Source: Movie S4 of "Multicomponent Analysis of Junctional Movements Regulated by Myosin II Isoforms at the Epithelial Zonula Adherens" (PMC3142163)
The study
The authors film cell-cell junctions in cultured human MCF-7 epithelial monolayers and measure how the zonula adherens (ZA, the apical belt of E-cadherin adhesion) moves perpendicular to itself, in control cells and in cells depleted of either Myosin IIA or Myosin IIB.

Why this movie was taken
It is the Myosin IIB knockdown example, to be compared with matching control and Myosin IIA knockdown movies. Endogenous E-cadherin is knocked down and replaced by mouse E-cadherin-GFP (grey/white here), which marks cell-cell contacts. Cells were also infected with lentivirus carrying Myosin IIB shRNA and soluble mCherry as infection marker; mCherry is not evident in this single-channel movie, so which cells are infected cannot be told from it. Spinning disc confocal, 37°C; a single z-section at the ZA taken from full z-stacks. One panel, 30 frames, 102 s apart; the printed clock (min:s) runs from 00:00 to 49:18. No scale bar; analysis used 0.11 µm per pixel, but whether the movie file keeps that scale is unsure.

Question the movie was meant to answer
How do E-cadherin-marked junctions move over about 50 min when Myosin IIB is depleted?

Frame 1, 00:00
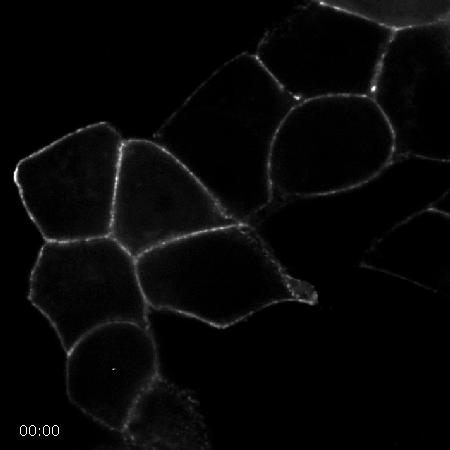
These MCF-7 cells hold together through the zonula adherens, where E-cadherin molecules on neighbouring cells bind each other and connect through catenins to cortical actin. Myosin II pulls on that actin, so a junction's position reflects a balance of forces: tension along the contact, pull from the cortex on each side, and pressure from the two cells. An imbalance moves the junction sideways. In earlier work on these cells, Myosin IIA mainly supported E-cadherin clustering, and IIB the integrity of the apical actin ring. This movie asks how junctions move when IIB is depleted, though it cannot show which cells carry the shRNA.

At the start, adhesion is largely intact: E-cadherin-GFP forms thin, nearly continuous belts that meet at well-defined vertices. Several contacts in the left-hand group are fairly straight, consistent with remaining tension, but a rounded cell to their upper right bows into its neighbours, suggesting unequal pressure or cortical tension across its contacts. Other borders are faint, broad or punctate, notably along the right side of the central pair's lower cell; there the membrane may slope through the section, or adhesion may be less organised. The dark surroundings could be cell-free, or hold cells with little GFP. One frame cannot show movement, so this is the baseline.

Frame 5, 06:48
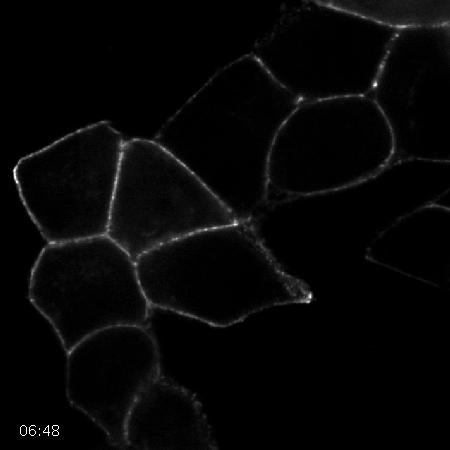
The monolayer keeps its neighbour arrangement while individual junctions adjust: no contact visibly breaks or swaps partners, so E-cadherin adhesion holds even as local force balance shifts. The rounded cell's upper contact flattens from an arc to a nearly straight, slightly tilted line, although its left end stays loose. Its pressure imbalance has probably eased there, or tension along that contact has risen; the cell's lower and right sides remain bowed.

The upper central cell's long outer border also straightens, losing about half of its bow. Near the vertex shared with the lower cell, a broad, doubled band of E-cadherin-GFP resolves into a single line over a few minutes, probably as the membranes become more upright or the adhesions gather; a small focus shift could contribute. The lower cell's pointed tip narrows and draws back slightly, mostly late in the interval. At the bottom of the group, two cells lengthen their shared contact as its lower vertex moves outward, and the middle-left cell pushes its arched contact into the bottom cell below by about a twentieth of that cell's width. The upper-left cell's borders barely move, so remodelling is local, and without a control its link to IIB loss is open.

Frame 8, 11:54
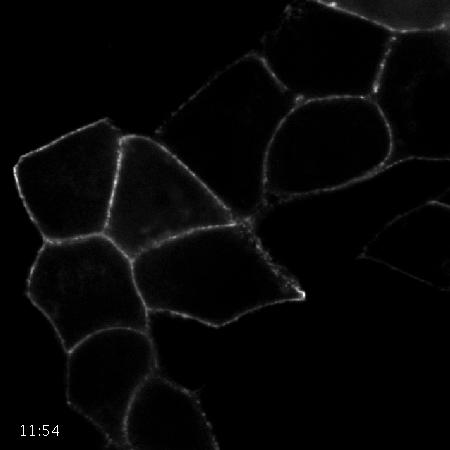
The junctions keep evening out their forces without any cell changing neighbours. The rounded cell's lower contact moves up into the cell and begins to line up with the neighbouring junction at its right corner, where the loose mesh closes to two narrow parallel strands. Tension has probably risen along this chain of contacts, or the pressure difference across it has eased. The large cell at the top pushes its lower vertex toward the rounded cell, so that contact shifts sideways.

E-cadherin also becomes more tightly arranged in places: the bottom cell's diffuse, punctate upper edge sharpens into a thin belt, and the mesh near the lower central cell's tip narrows. Either the adhesions are gathering or the sloping membranes are steepening into the section. That tip retracts gradually, while the isolated cell facing it advances by about the same distance. A dim cell between them could link the two, but a slight drift of the field contributes. The left-hand junctions are not all still: the middle-left cell's contacts with the two central cells shift into it about as far as the rounded cell's left contact moves, while the upper-left cell's outer borders hold their place.

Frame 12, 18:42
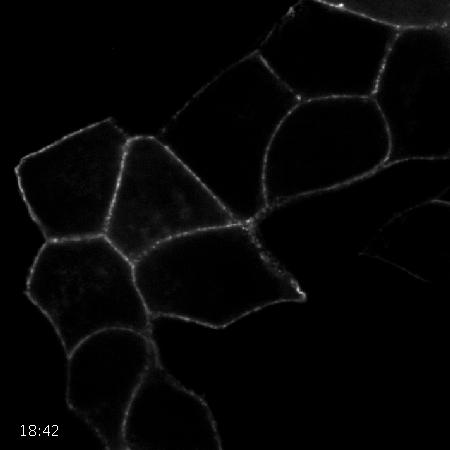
[clock 18:42] The cells keep their neighbours while E-cadherin becomes better organised at several vertices. The short bridge between the central pair and the rounded cell's lower corner changes from scattered puncta to a more continuous band, mainly by the end of the interval. At the rounded cell's upper corner, a loose cluster and gap resolve into a sharp vertex joined to a straight contact. Cadherin clusters may be compacting under tension, or membrane may be rising into the section. The upper central cell's arched top flattens between two corners, so forces are also redistributing within the left-hand group.

The two bottom cells extend their contact upward into a broad, partly doubled band, while the lower cell's outer corner moves outward, probably as the cells spread or overlap there. The lower central cell's tip has stopped retracting, and its punctate right border persists, so tightening is not uniform. The isolated cell stays nearly in place but dims, giving no further support for mechanical linkage.

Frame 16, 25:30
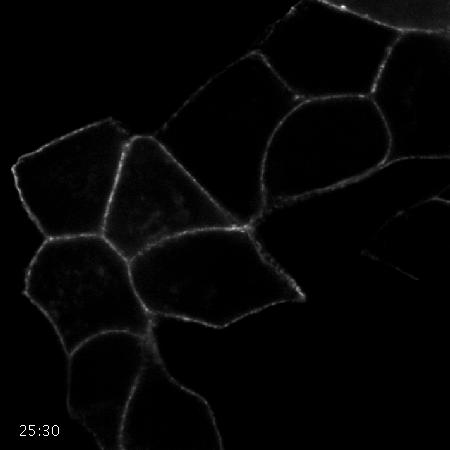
The junctions keep shifting sideways while every contact and neighbour pairing persists. The largest change is at the bottom of the group, where the bottom pair's shared contact zips further up along the bottom cell's formerly free side, lengthening by roughly a fifth, until its loose band nears the middle-left cell's corner. The lower cell is probably spreading along its neighbour, laying down new adhesion as it goes, although overlap of sloping membranes could add to the band.

The lower central cell's contact with the cell to its left turns from an angular line into a smooth bow toward that neighbour, mostly in the second half of the interval. The lower central cell has probably gained the pressure advantage there, or its neighbour's cortex has softened. The vertex by the bridge moves down into the lower cell, and the bridge now runs almost directly into the rounded cell's left contact, suggesting that pull is rebalancing along this chain. The large top cell's border also moves down into the cells below.

E-cadherin compacts near the lower central cell's tip, where the punctate band becomes a finer, more continuous line, although the border above stays patchy. Tightening is reversible: the rounded cell's upper-left vertex loosens, its corner pulling away from the bright cluster. The isolated cell's continued dimming could be bleaching or membrane leaving the section.

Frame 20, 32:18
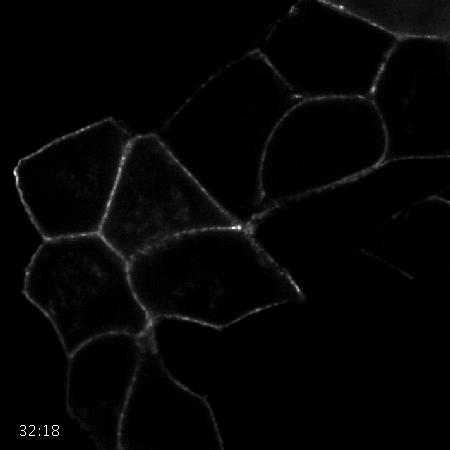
The central junctions redistribute E-cadherin while every existing contact persists. Along the contact between the two central cells, E-cadherin-GFP concentrates into a compact bright streak beside the bridge vertex, brightening there by about a fifth, while the opposite end becomes broader and more diffuse. Cadherin may be clustering or flowing toward the vertex as the membrane at the other end tilts; bleaching cannot explain a local gain.

The bridge also changes alignment. It now runs smoothly into the rounded cell's lower contact, while that cell's left contact tapers off just above it, with a faint gap by the end. The direct line to the left contact noted earlier was therefore transient, and pull may now pass along the lower contact, although the gap could be membrane leaving the section.

Below, the middle-left cell's loose lower-right corner sharpens into a short oblique contact, which now seems to face the bottom pair's lower cell as that cell reaches the end of its climb; this would be a new neighbour, gained without losing another. The pair's adjoining outer border fades. The large top cell advances further, by about a twentieth of the rounded cell's width. Compaction and loosening thus occur side by side, so adhesion is being locally reorganised rather than lost.

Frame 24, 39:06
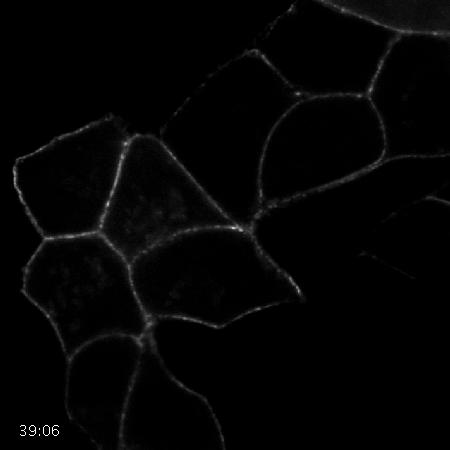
The central junctions reverse part of their last rearrangement, and no existing contact is lost. The rounded cell's left contact extends down and closes its gap at the bridge. Around 36–37 minutes the bridge is a loose set of puncta, and it then compacts into a shorter, steeper link where the left and lower contacts meet. That gap was therefore temporary, and any shift of pull to the lower contact alone did not last.

Along the contact between the two central cells, the bright E-cadherin streak weakens while the diffuse far end narrows, so cadherin is probably redistributing again as the membrane becomes more upright, although bleaching could add to the dimming. The lower central cell's bow into its left neighbour flattens, suggesting that its pressure advantage has eased. Its patchy right border thins. The bottom pair's broad vertex thins too, and the lower cell keeps its short contact with the middle-left cell there. The large top cell's right-hand vertex draws back slightly, ending its steady advance there.

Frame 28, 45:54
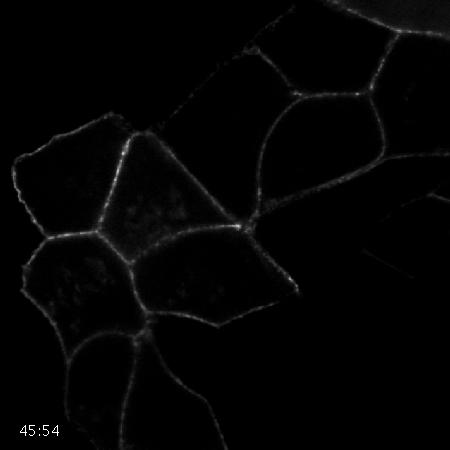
The central junctions tighten again, and no contact is lost. Where the contact between the two central cells meets the left neighbour, its end broadens around 42–44 minutes, then resolves into a sharp vertex; at the opposite end, E-cadherin stays concentrated beside the bridge. Adhesions are probably compacting as tilted membrane becomes upright, although the brief blurring could partly reflect focus.

The upper-left cell's outer borders, smooth until now, become finely wavy. Its free cortex has probably slackened or begun to ruffle there, so tightening at the centre is not shared by the group's edge.

The lower central cell's lower-left corner also sharpens and moves slightly upward, leaving only faint, loose signal between it and the bottom pair. Its right-hand tip resumes a small retraction, mostly in the second half, while its lower border ends short of the tip. Cortical contraction could explain this, but membrane may also be leaving the section.

The bridge again runs almost directly into the rounded cell's left contact, while the adjoining end of its lower contact becomes diffuse. Local force balance therefore keeps shifting back and forth, with adhesion maintained.

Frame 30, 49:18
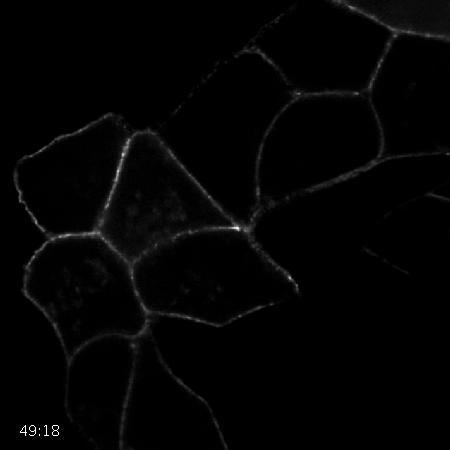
The junctions keep readjusting to the end of the movie, again without losing a contact or a neighbour. The middle-left cell's loose lower-right corner becomes a continuous curve that caps the bottom pair's lower cell, so the contact between these two now looks well organised; its outer border keeps its angular corners. Adhesion has probably compacted at that corner, although membrane could also be steepening into the section. The adjoining ends of the bottom pair's borders stay faint, so that junction is not tightening evenly, and the upper-left cell's outer borders remain wavy.

The rounded cell shifts a little further toward the left-hand group, its left, right and lower contacts moving together. At its upper-left vertex, the corner rejoins the bright E-cadherin cluster, mostly in the second half, reversing its earlier loosening. E-cadherin stays concentrated beside the bridge, but the far half of the contact between the two central cells becomes patchier, as does the start of the rounded cell's lower contact.

Over about 49 minutes, adhesion has therefore persisted while junctions shifted and reorganised locally, often reversibly. Whether IIB loss altered that motion needs the matching control.

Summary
E-cadherin holds neighbouring cells together, while cortical actomyosin and cell pressure set where each contact lies. Over 49 minutes no contact visibly tore, but junctions moved continually. The lower central cell's tip drew back mainly by 11:54, and scattered E-cadherin beside it became a finer band by 25:30, probably by compaction or by membrane steepening into the section. The rounded cell's lower contact straightened gradually, mostly between 15 and 29 minutes. From 25:30 to 49:18 the bridge next to the rounded cell repeatedly realigned, and E-cadherin was concentrated, with a dip around 44 minutes, at the neighbouring end of the central pair's contact.

The largest rearrangement was in the bottom pair. Their shared contact zipped upward and nearly doubled in visible length, mostly between 12 and 25 minutes, and from about 32 minutes the lower cell appears to touch the middle-left cell. A neighbour was gained; none was lost. The middle-left cell meanwhile expanded by roughly a tenth in this plane, bowing outward and into the bottom cell below. From about 42 minutes the upper-left cell's smooth outer borders became wavy, which suggests a slacker or ruffling free cortex.

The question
Junctions moved slowly, unevenly and partly reversibly, without visible breakage. The rounded cell's left, right and lower contacts each shifted by about a tenth of the cell's width while its area in the plane stayed nearly constant, so this was displacement and reshaping, not swelling. The arched contact between the middle-left and bottom cells moved at least as far. The upper-left cell's upper border stayed fixed, so field drift cannot explain these movements. Steady shifts carried smaller back-and-forth movements.

The matching movies, one field each, give a first comparison. Sideways junction movement here was similar to the control field, or somewhat smaller in net displacement, and movement in the Myosin IIA-depleted field was larger (about 1.4 times the control by either measure). This example therefore shows no obvious increase in movement after IIB depletion, but one field cannot establish an effect or its absence. Tilt and focus blur some movements, overall signal falls by about half, the scale is uncertain, and infected cells cannot be identified.

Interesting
1. The contact between the upper-left and middle-left cells shortens by roughly a quarter, while the middle-left cell's contact with the upper central cell lengthens (00:00, 49:18). This could be early, incomplete neighbour exchange. The length change is fairly certain, its meaning is not. Longer movies and laser cuts comparing recoil would test it.

2. E-cadherin beside the bridge vertex brightens by 32:18, dips by about 44 minutes and recovers by 49:18, while the middle of that contact dims steadily and more than the left-hand group as a whole. Adhesion may be reinforced where pull concentrates, or cadherin may flow there. I am confident of the asymmetry, not the cause. Photobleaching recovery at both ends, photoconversion, and vinculin imaging would help.

3. Internal puncta emerge in the upper central and middle-left cells by about 12 to 17 minutes and brighten while the contacts fade; the upper-left cell shows no such gain. Bleaching cannot produce this. They may be endocytosed or recycling E-cadherin, but focus change or autofluorescence could contribute. I am fairly confident of the gain, much less of its identity. Full z-stacks, surface-label uptake, Rab5 or Rab11 markers and GFP-negative controls would distinguish these.

